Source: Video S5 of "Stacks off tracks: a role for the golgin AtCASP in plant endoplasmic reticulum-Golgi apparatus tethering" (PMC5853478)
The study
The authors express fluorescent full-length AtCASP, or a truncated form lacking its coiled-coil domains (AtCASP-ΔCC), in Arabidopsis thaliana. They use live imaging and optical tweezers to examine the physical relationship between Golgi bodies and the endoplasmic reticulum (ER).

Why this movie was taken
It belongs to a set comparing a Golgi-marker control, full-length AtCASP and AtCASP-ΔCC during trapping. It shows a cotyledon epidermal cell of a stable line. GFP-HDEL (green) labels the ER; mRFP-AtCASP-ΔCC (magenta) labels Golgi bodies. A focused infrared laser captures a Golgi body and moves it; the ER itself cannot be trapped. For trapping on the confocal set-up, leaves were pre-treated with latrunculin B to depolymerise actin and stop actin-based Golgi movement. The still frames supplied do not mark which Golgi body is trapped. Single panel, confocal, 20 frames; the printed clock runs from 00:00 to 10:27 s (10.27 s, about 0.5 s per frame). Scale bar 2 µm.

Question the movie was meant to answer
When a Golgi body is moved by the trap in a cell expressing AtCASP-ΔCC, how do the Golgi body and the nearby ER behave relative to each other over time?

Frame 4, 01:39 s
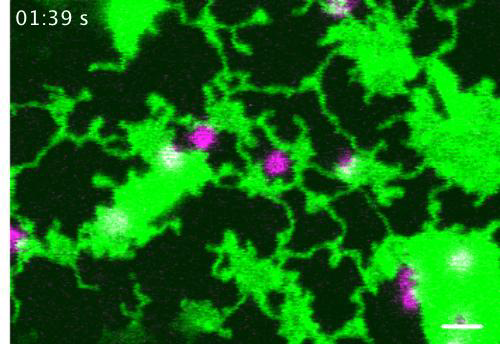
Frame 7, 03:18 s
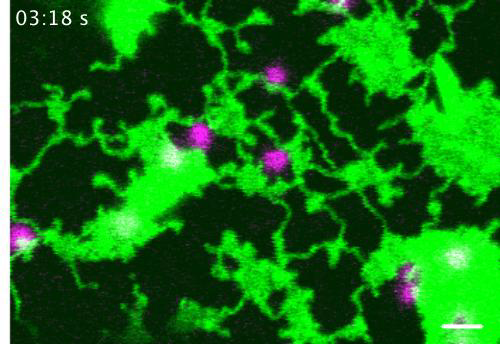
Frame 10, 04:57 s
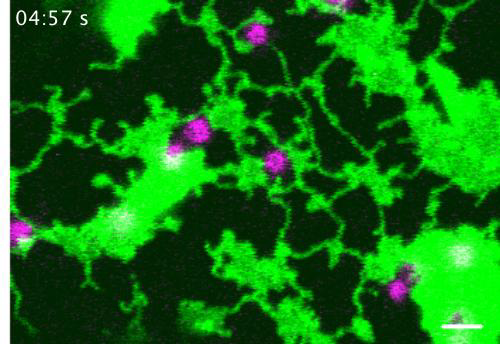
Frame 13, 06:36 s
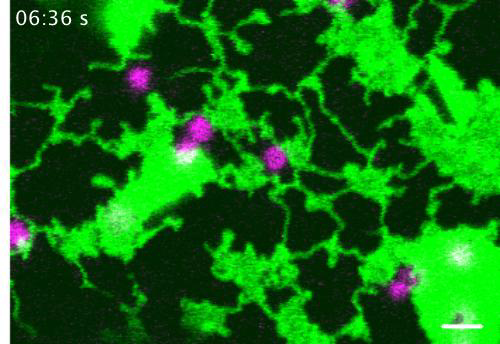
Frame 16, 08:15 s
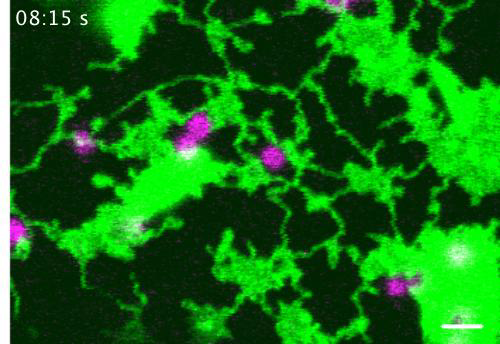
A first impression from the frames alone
The body seems to exchange one ER tubule for another at ER encounters, never visibly trailing two. Seen: each change of trailing tubule occurs around contact with other ER: the small patch (frames 4-5), the cross-tubule (7-8), the ER beyond the branched end (10-12) and the strand beside the stub (16-17). At most one trailing tubule is evident at a time. Inference: release may be a hand-off in which meeting new ER frees or replaces the old contact, rather than a weak link breaking under load. One dominant attachment site per stack would also give this pattern. It offers an alternative to reading every loss as weakness caused by AtCASP-ΔCC.

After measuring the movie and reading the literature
Dragged Golgi body leaves ER strand behind
In one plant cell where a laser dragged a Golgi body through the ER, one strand it pulled out stayed behind joined to ER it had crossed, and one control cell did the same at five of five crossings without losing the Golgi body, so the movie does not show that meeting new ER makes the body swap one strand for another.

The tests that would decide this could not be run: fusion versus overlap, which contact the body holds, and loss rate against ER distance over many events. What follows rests on one cell per movie.

A trapped Golgi body in an AtCASP-ΔCC cell is drawn up through the ER network, then left and down. The first reader saw its trailing tubule change at each meeting with other ER, and proposed that new ER frees or replaces the old contact.

Of the four changes listed, one is a measured left-behind strand. It is absent in frames 1-2, appears behind the body in frame 3, and persists to frame 20 joined to the small patch. The second shows no clear exchange: strands either side of the crossed tubule are near-collinear. The third is a true separation of about 1.2-1.5 um in frame 12. The fourth is the shortening of a strand already following with a gap. A further gap of about 0.9 um opens in frames 8-9, though a thin strand points to the body.

Nearness to ER cannot decide the matter. 78% of random positions lie within one body radius of ER, and moved copies of the path touch ER on 94% of steps, against 14 of 18 real ones. "Never two" is weak: in frame 10 the body touches a branched ER end while another strand lies opposite.

In control S3, 5 of 5 encounters, judged by eye, leave a lasting edge, keep one tail and cause no loss. So the swap-like look needs neither AtCASP-ΔCC nor release. In S2 a dragged ER lobe lets go in open cytoplasm.

Some results go against my reading. Three of five separations examined come at or just after an ER encounter: two in S5 and one in S4. In S4 the dragged ER falls back from a node and leaves no lasting edge. The control's stronger tether may hide a hand-off that occurs only in altered lines. The fast step at frames 10-11 also leaves load as a possible trigger.

My reading, about 60%, is that dragged tubules join ER that they cross, while losses reflect a weakened tether with an unknown trigger. Joining and cause are inferred.

The paper plots this movie in Fig. 5c,g and reports repeated detachment and re-attachment. The nearest known result that I opened is a commentary saying that Sparkes et al. 2009 saw dragged stacks establish contacts at new ER sites. What remains is whether crossings promote loss when the tether is weak, which I put at 13%.

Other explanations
1. Hand-off: meeting ER frees or replaces the old contact (about 15%). For: 3 of 5 separations examined are at or just after an encounter (S5 frames 7-8 and 11-12; S4 frames 8-10). Against: 0 of 5 control encounters caused loss, though that line is a stronger tether so this does not exclude hand-off in altered lines; S2 frames 30-34 show a dragged ER lobe letting go in open cytoplasm with no new ER met; ER nearness is near-saturated; the freed S4 body passes other ER without visibly dragging it.
2. Load or speed breaking a weak link (about 15% as the sole trigger in S5). For: the fastest step, 5.1 um/s at frames 10-11, precedes the largest gap. Against: 4.1 um/s (3-4) and 4.4 um/s (14-15) are not followed by loss, and only two separations exist. The 4.4 um/s step at 6-7 does precede the frame 8 gap.
3. Apparent gaps from a dim or out-of-focus tubule (about 10%). For: control S3 frame 22 gives a similar reading with a dim strand. Frame 8-9 gaps could be this, since a thin strand is seen pointing to the body. Against: in frame 12 no strand reaches the body at three thresholds.
4. One dominant attachment site per stack: cannot tell. One main tail is seen in S5 and S3, but neighbours cannot be resolved and no exit-site marker was used. It is compatible with all the readings above.

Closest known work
Nearest opened: PMC5853868 (commentary). It says Sparkes et al. 2009 found that laser-displaced stacks drag ER tubules and can establish new contact sites at other ER locations, also after actin depolymerisation. Same: dragging, then new contact elsewhere. Different: no claim that new contact causes release. The 2009 paper itself was not read.
PMC5853478 (source, opened): detachment, re-attachment, second tubule, following with a gap. Same events; no hand-off idea.
PMC4809892 (opened, passages): trapped Golgi remodel ER, which can be hooked or anchored in place, read as plasma-membrane anchoring; this could also hold a left-behind strand.
PMC9585722 (opened, passages): trapped Golgi pull strands of attached ER.
PMC7322076 (not opened, abstract opening): capture and release of ER exit sites by Arabidopsis Golgi, several around a stack; a lead only.
PMC3866526 and PMC12312388 (not opened, abstract openings): ER fusion builds the network.
Left as new: only the untested question whether crossings raise the chance of loss when the tether is weak.

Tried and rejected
Rim sector counts as a count of tails: confounded by surrounding ER. A double line in the strand in frames 8-9: row profiles gave mostly single peaks, so two tubules are not claimed. ER nearness as evidence for hand-off: near-saturated by chance. No splice, repeat, bleaching or gross drift was noticed on viewing all frames; none of these was measured. S2's first separation (7.8 s in Fig. 3b) was viewed but not scored, so the five separations are not a complete census.

